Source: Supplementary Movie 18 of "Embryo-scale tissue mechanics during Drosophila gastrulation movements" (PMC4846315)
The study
The authors film whole, living Drosophila embryos during early gastrulation, and use infrared lasers, mutants and a computer model to ask how cells in ventral, lateral and dorsal regions behave and what their mechanical properties are.

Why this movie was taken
It belongs to a set of laser dissections of the actomyosin meshwork at the apical (outer) side of the cells, done in different regions and before or at the onset of gastrulation; any movement of the meshwork after a cut is used to infer its tension. Here the lateral side is cut. The exact stage is not given with the movie; it is probably the onset of gastrulation (stage 6). Single greyscale panel: F-actin, most likely the MoeABD::GFP reporter used in the paper (brighter means more F-actin). The cut was made with a femtosecond laser at 950 nm on a confocal microscope with a 63x water objective. The movie has 7 frames, some apparently repeated. The frame interval, the length of the white scale bar and the orientation of the embryo are not stated.

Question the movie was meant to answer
What, if anything, happens to the apical F-actin meshwork of lateral cells after it is cut with the laser, and how quickly?

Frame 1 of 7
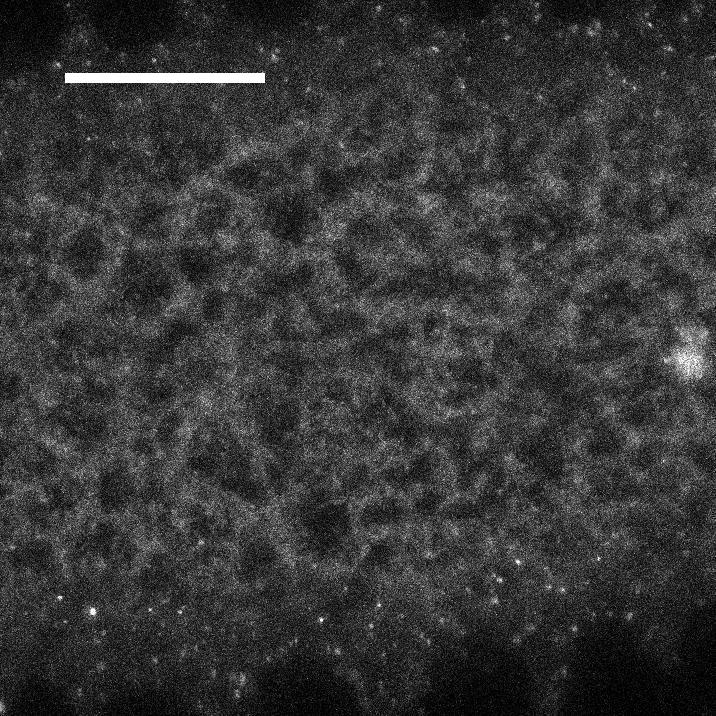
The lateral cells of this early embryo form a single epithelial sheet, recently made by cellularization. Each has a thin actomyosin cortex under its outer surface, tied to its neighbours through adherens junctions. Myosin II pulling on cross-linked actin puts such a cortex under tension, while filament turnover continually rebuilds it. In ventral cells, known from other work, strong apical myosin recruitment drives constriction and furrow formation. Lateral cells do not run that constriction programme, although the companion Myosin II movie shows scattered clusters gathering in them around gastrulation onset. In other work they are later stretched as the ventral tissue pulls inward (PMC11081494). The laser cut asks how much tension the lateral meshwork itself carries: a taut mesh should recoil quickly from the cut, a slack one should barely move.

Here the F-actin, probably reported by MoeABD::GFP, forms a patchy, continuous web with small actin-poor gaps, and no straight, empty slit suggests a cut yet. Cell outlines are hard to trace, as expected if the focal plane grazes the apical cortex above the junctions. No cables or regular array of dense apical foci stand out, so nothing suggests ventral-style constriction, though actin alone cannot report myosin activity or tension. One isolated, actin-rich patch at the edge of the field is of uncertain origin. This is the baseline for judging any recoil.

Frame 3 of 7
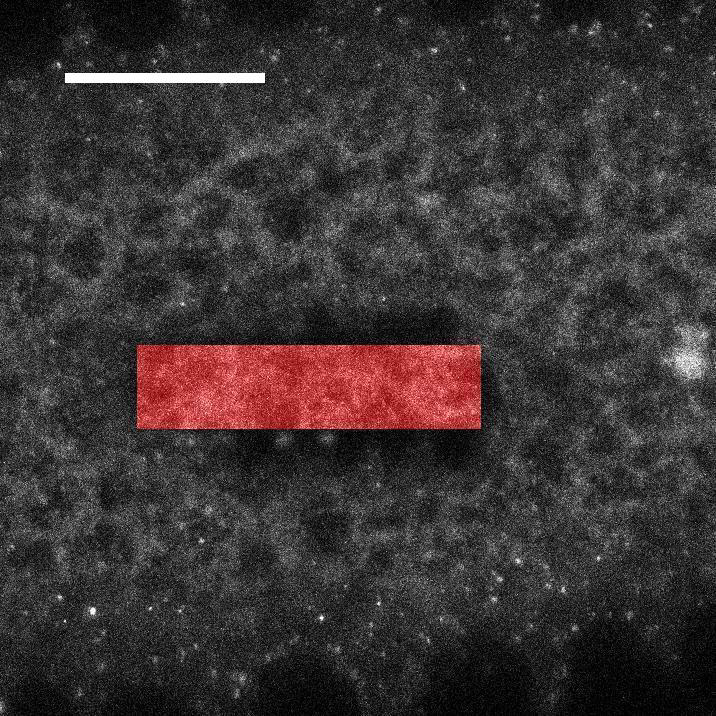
The laser has disrupted the lateral cells' apical F-actin signal, and the mesh beside the target has shifted slightly outward. Actin-poor bands run along both long sides of the target, reaching past its edges by up to about half its width and least complete toward one end. The web inside the marker is a copy of the pre-cut image, so what happened to actin in the target itself is hidden.

The mesh just beyond the bands lies about 6-7% of the target's width farther out on each side, and the shift fades within roughly two target widths. Recoil of a weakly tensed network would do this, with the short reach set by cytoplasmic drag and by attachments to junctions and membrane. Laser heating or a gas bubble that swells the spot, or a bulge that carries the cortex out of the focal plane, could push the mesh in the same way and would also darken the bands, as could bleaching. The outward shift is therefore real but does not yet prove tension. No dense actin rim has piled up at the margins. The few new bright spots near them could be collapsed actin or damage products. Without a frame interval, no recoil speed can be given.

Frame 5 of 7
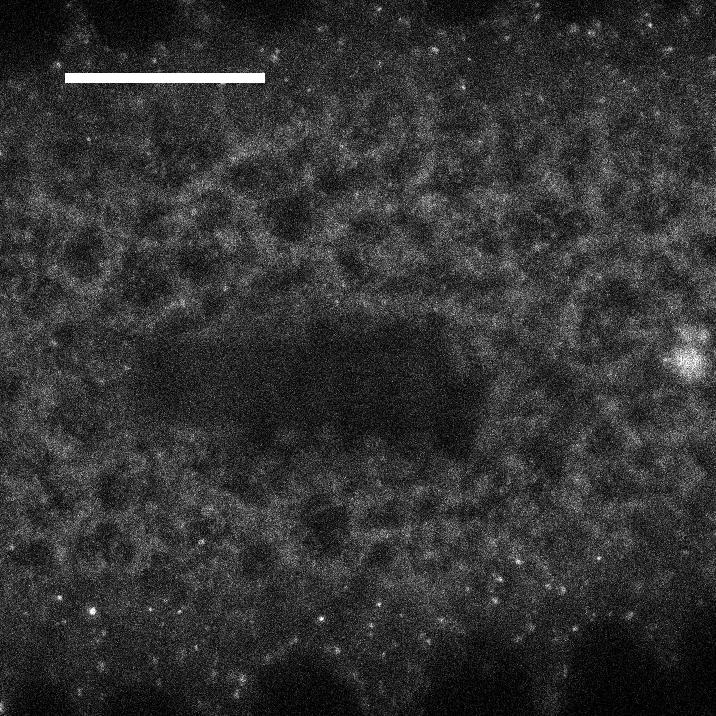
The lateral cells' meshwork is moving back toward the cut rather than opening. On both long sides the outward shift of the nearby mesh has fallen from about 6-7% to about 2-3% of the target's width, while the cortex two target widths away has hardly moved. With the marker gone, the target is a broad zone with no resolvable F-actin web. This zone is about 15% narrower than the earlier outer limits of the dark bands along most of its length, and more than a third narrower at one end. Two actin spots at one margin have faded and remain almost in place.

A network that had released strong, sustained tension should stay apart or keep separating, so the return favours low net tension in the lateral meshwork, or strong anchoring to junctions and membrane. It could be the collapse of a brief laser-induced swelling, or a small elastic recoil that reversed; the movie cannot tell which. The bands regain signal quickly, which suggests that much of the actin there survived and had been bleached or carried out of focus. The zone's faint, featureless signal is probably unbound reporter diffusing in, with some actin reassembly possible at the margins. No dense contractile ring, as in wound healing, surrounds it.

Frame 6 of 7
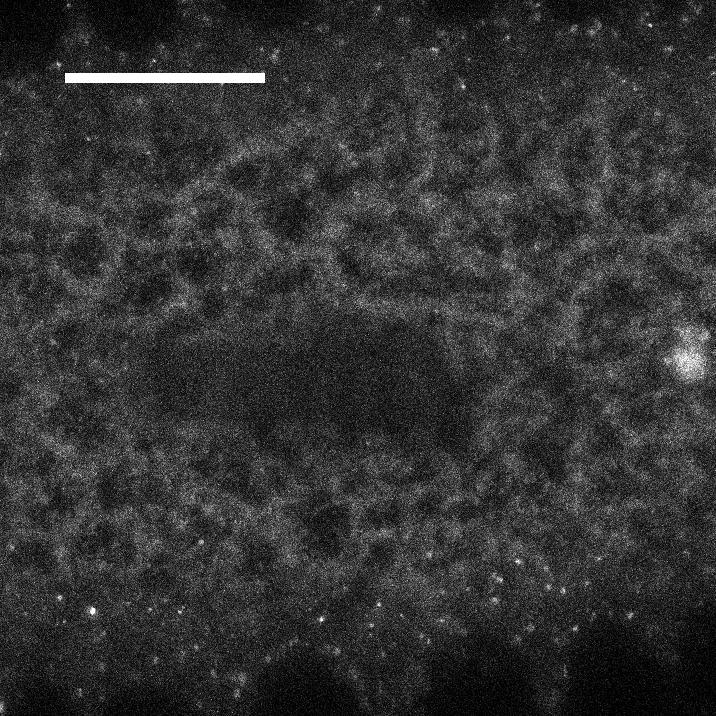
The lateral cells' cortex still shows no delayed recoil, and the cut zone is regaining signal. The mesh on the two sides lies only about 1-2% of the target's width from its pre-cut place, and the dark zone is narrower again. Tension strong enough to drag the surrounding meshwork outward should have kept it displaced, so low net tension or firm anchoring remains the better reading. The isolated actin-rich patch is also still, but it lies too far away to report the local pull.

Inside the zone the faint reporter signal has risen and its edges have softened, while the web around it has not brightened. The flanking bands and the core now differ. In the bands the web returning is recognisably the pre-cut one, which favours bleached or temporarily out-of-focus actin that survived the pulse and is exchanging its reporter, though new filaments growing on the same anchor sites could also restore it. The core has no resolvable mesh, so destruction and bleaching cannot be separated there. The thin actin streak that stands out along one margin is mostly part of this pre-cut web and does not encircle the zone, so it is not evidence of a contractile wound ring.

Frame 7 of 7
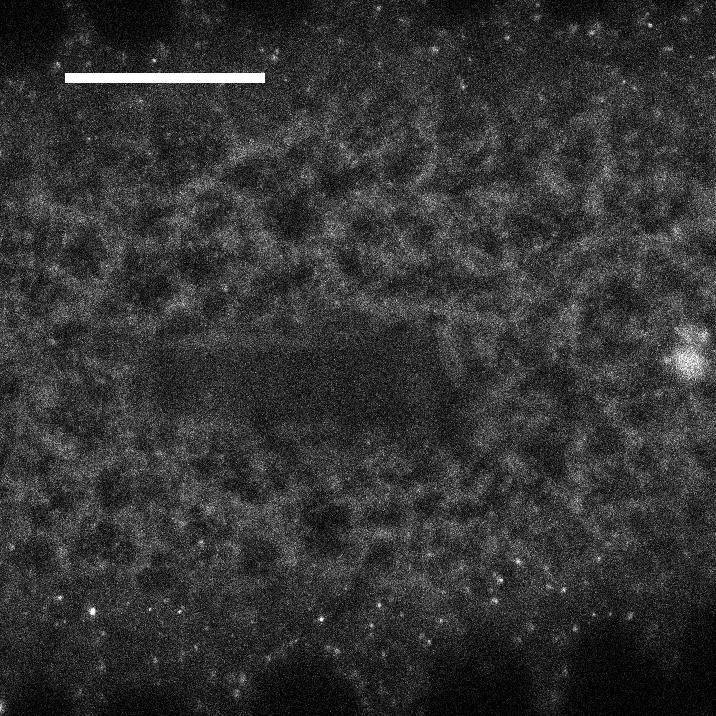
The lateral cells' cortex ends the movie nearly where it began, within about 2% of the target's width beside the cut, while F-actin signal returns. The surrounding meshwork therefore still behaves as if it carries little net tension or is firmly anchored. Away from the cut even the finer web keeps most of its pattern, so the movie is probably short compared with full remodelling of this cortex.

Signal rises most strongly at the margins, where the pre-cut web is again recognisable along both long sides, and a short actin streak at one end of the zone is clearer. The core brightens more evenly and more weakly: by now it has regained roughly a quarter of the signal lost between the pre-cut mesh and the first open view of the zone, without a resolvable web. Free reporter spreading through the cytoplasm would give such an even rise. The core also keeps a fairly straight edge on one side and is close to the target's width, which fits a laser-defined area of damage or bleaching better than a hole pulled open by tension. Reporter exchange on surviving filaments probably dominates in the margins, with new assembly possible, but the core stays undecided. No contractile ring has formed, and recoil speed remains unmeasurable without timing.

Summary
The lateral cells' outer cortex is an actin mesh that myosin II can tense, that junctions and membrane anchor, and that filament turnover rebuilds. In frame 1 it forms a patchy, continuous F-actin web (probably MoeABD::GFP) without the dense foci expected of ventral-style constriction. By frame 3 the laser has acted: F-actin signal is lost in bands beyond both long sides of the target, and the nearby mesh has shifted outward by about 6-7% of the target's width on each side. The marker, filled with the pre-cut image, hides the target itself. In frame 5 the target is a broad zone without a resolvable web, but the mesh has moved most of the way back and the zone is narrower than the earlier bands. In frames 6 and 7 the mesh lies within about 2% of its starting place. The pre-cut web reappears in the bands, while the core brightens weakly without a mesh. The surrounding cortex therefore behaves as if it carries little net tension or is firmly anchored. Frames 2 and 4 repeat frames 1 and 3, and times can be given only as frame numbers.

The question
After the cut, the lateral meshwork loses its F-actin signal locally and makes only a small, brief outward movement, which largely reverses by frame 5; the zone then closes in rather than opening. The ventral companion movie behaves differently: after a cut of similar proportions, the empty zone widens and lengthens through its last frame, by about 9% in length over its six post-marker frames, and the mesh beyond its ends keeps moving away. This contrast favours lower net tension in the lateral meshwork, though one movie of each, unstated intervals and possibly different laser damage limit the comparison. The brief shift could be a small recoil, laser-induced swelling or a bulge out of focus. In another study, laser cuts through lateral ectoderm before or within 5 minutes of gastrulation onset gave no obvious initial shrinkage, and later cuts gave signs of compression (PMC9081377). Those cuts tested the tissue rather than this apical mesh alone, and did not show that tension was absent. Speed cannot be measured here.

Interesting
First, the outward shift reverses between frames 3 and 5. I am confident of the movement and unsure of its cause. Imaging in depth with a membrane marker during the pulse, and cutting after inhibiting Rho kinase, would separate swelling or bulging from elastic recoil.

Second, the web returning in the bands matches the pre-cut one, while the core brightens evenly without a mesh. The bands may have been bleached or briefly out of focus, with real damage confined to the core. I am fairly sure of the pattern and less sure of the cause. Bleaching the same area at low power, and cutting after blocking actin assembly with latrunculin, would help.

Third, no actin ring surrounds the cut, although short streaks are clearer at its edge in frame 7. The membrane may be intact, so no wound response was triggered, or the movie may be too short. I am moderately sure that a ring is absent. Longer imaging with labelled myosin, Rho1 and membrane, plus a dye-entry test, would distinguish these.

